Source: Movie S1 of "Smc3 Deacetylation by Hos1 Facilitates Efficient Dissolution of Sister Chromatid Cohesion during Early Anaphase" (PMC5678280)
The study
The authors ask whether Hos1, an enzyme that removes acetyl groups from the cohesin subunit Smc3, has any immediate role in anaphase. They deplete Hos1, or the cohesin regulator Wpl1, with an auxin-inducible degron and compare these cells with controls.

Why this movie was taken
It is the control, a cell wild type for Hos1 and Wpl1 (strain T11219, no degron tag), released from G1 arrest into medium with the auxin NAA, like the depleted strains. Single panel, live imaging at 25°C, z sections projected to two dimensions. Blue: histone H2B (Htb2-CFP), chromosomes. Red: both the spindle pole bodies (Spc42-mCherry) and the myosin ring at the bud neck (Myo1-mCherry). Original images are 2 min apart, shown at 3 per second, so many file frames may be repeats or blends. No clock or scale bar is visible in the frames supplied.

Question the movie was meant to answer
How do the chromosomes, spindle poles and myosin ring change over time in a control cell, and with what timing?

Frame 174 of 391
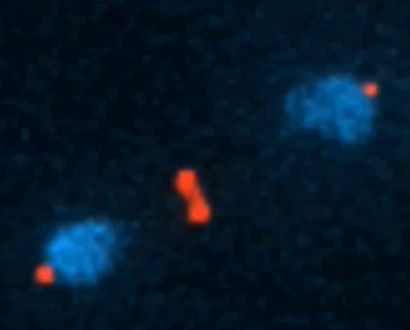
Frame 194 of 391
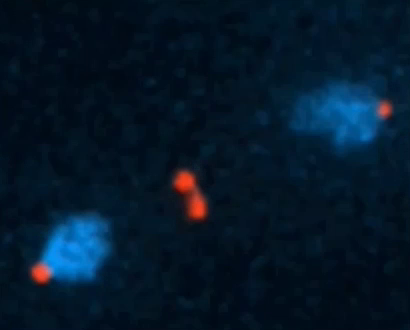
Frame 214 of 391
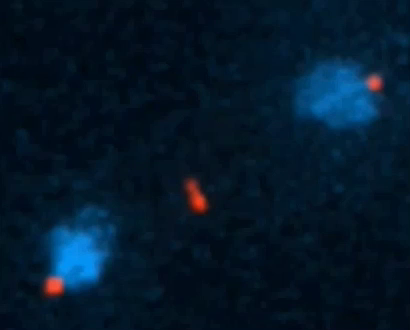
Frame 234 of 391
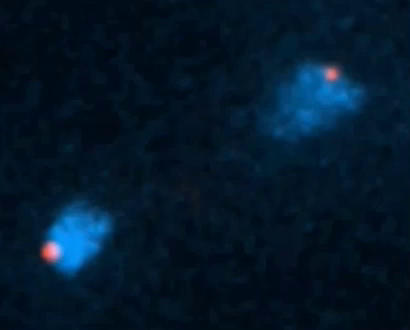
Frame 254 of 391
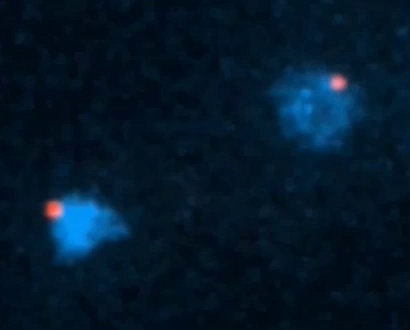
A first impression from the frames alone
The ring closes most of the way while the poles keep full separation and still pivot together. Seen: Myo1 span falls by roughly two fifths between frames 190 and 212, but pole separation changes by less than about 1%. Over those steps the line between the poles rotates about 7° and still crosses the ring. Only at frame 223 do the poles approach by about 6%; afterwards they move independently. Published tubulin imaging, as cited in the notes, puts spindle disassembly before constriction in most cells. Inference: the coupled pivoting favours a spindle intact during constriction over poles merely held by astral pulls. The midpoint between the poles also lies on the mother side of the ring, so the ring would close beside the midzone rather than on its centre.

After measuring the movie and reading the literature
Poles stay apart while the division ring tightens
In this one control yeast cell the two spindle poles stayed as far apart as they ever got for about six minutes while the division ring shrank, then came together as it neared closure; whether the spindle between them was still intact was not tested, because it was not labelled.

The claim that matters, an intact spindle during ring closure, could not be tested: no microtubule was labelled. The substitute test, whether the two poles pivot together during constriction, was not significant (p=0.37 and 0.41, five images) and has little power.

At the end of mitosis a budding yeast cell takes apart its spindle and closes a myosin ring at the neck. The first reader noticed that in this control cell the ring shrinks while the poles remain fully apart. That holds in 1 of 1 control movie. There is one real image per ten file frames, so the interval is six minutes. The ring's span falls 42% and its signal to a quarter, while pole separation stays at 378-380 pixels, a range below 0.5%. At the next image the poles have approached by 6%, about ten times the step noise of a static pair. The line between the poles crosses the ring until then and misses it afterwards. A faint ring remnant persists at frame 246, so the ring is not cleanly gone at 234.

Over late anaphase as a whole the poles do line up through the neck (angle r=0.82, p=0.005), but the straightness result depends on a large swing well before constriction.

How general is it? Two of two closing cells in the movies keep about 99% separation until the ring is at about 80% of its span, but only this one holds to 56%; the Wpl1-depleted cell is already at 91% by then. The Hos1-depleted cell never closes its ring. In the paper, two of two plotted controls in Figure S1C have retracted to roughly 50-60% of maximum by ring loss, against 85-87% here, so this cell may be late. Stills in Figure 1C (this cell) and Figure 3B (two closing cells of other strains) show shrinking or weaker rings with distant poles. The text does not discuss it.

The nearest paper, PMC4957831, saw constriction start under a minute after spindle disassembly and end about 4.4 minutes after it in 32 cells. With the slow retraction here, the simplest reading is that the spindle comes apart near the start of constriction and pole separation lags. That is inference; I found no paper showing such a lag, and closure here is slower than published. An intact spindle until near-closure remains possible. That the ring closes beside the midzone is untested, since a midpoint between poles is not a midzone. What is left as new is one measured trace, of modest interest.

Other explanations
1. Spindle intact until the ring is nearly closed (the reader's view), about 25%. For: flat separation, poles in line with the ring to 216, loss of both at 226. Against: published order puts disassembly first; no significant coupling in the window; in the Wpl1-depleted cell the neck lies up to 47 px off the pole line while separation is 95-100% of maximum, so separation does not need a straight spindle, though a bent one is possible. Lacks: tubulin label.
2. Spindle broken, poles actively held by astral pulling, about 10%. No evidence for or against; separation alone cannot tell it from passive lag. Lacks: astral microtubule label or dynein mutant.
3. Artefact, about 5% for the observation. Frame repeats are regular; span, FWHM and intensity fall together with few saturated pixels. Projection of z sections may hide some change in true 3D distance; not testable from the file.
4. Ring closing beside the midzone: a midpoint is not a labelled midzone. Untested.

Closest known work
Nearest: PMC4957831 (opened). GFP-Tub1 and Myo1-GFP in 32 wild-type cells: constriction starts just after disassembly and ends about 4.4 min after it; it reports premature constriction and spindle breakage in endocytosis mutants, and cites spindle shearing in kip3 mutants. Same: order of spindle and ring events. Differs: microtubules seen directly; passages read give no pole separation against ring span. LEFT AS NEW: only a measured separation-versus-ring-span trace in one control cell and one Wpl1-depleted cell.
PMC8888506 (passages): Spc42 and Myo1 every 2 min, contraction times; no such trace found. PMC2701927, PMC6193047, PMC11433125, passages only: nothing on it found. PMC3003318, a recalled lead on spindle disassembly, was not available and is not evidence.

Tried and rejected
Coupling of the poles during constriction: not better than chance. Step correlation is also about zero (r=-0.05) in the Hos1-depleted plateau, where separation is steady, so it is a weak probe when movements are small; the null does not exclude an intact spindle. In the Wpl1-depleted cell it is mixed: step r=-0.31 and angle r=-0.59 for frames 10-20 (against coupling), but step r=0.74, p=0.05 and angle r=0.69, p=0.03 for frames 20-26, which run past ring loss, so positive correlation there does not mark an intact spindle; over 4-20, pairing p=0.04. Several windows were tried without correction for multiple tests. My first statement that the ring was gone at 236 is corrected: a faint remnant remains at 246. Matching the cell to a Fig S1C trace: no clear match. Pole midpoint as midzone: unjustified. Early images with a pole merged into the ring were not used; one Hos1-depleted image (196) where the ring was split by the tracker gives a false span of 17 px.

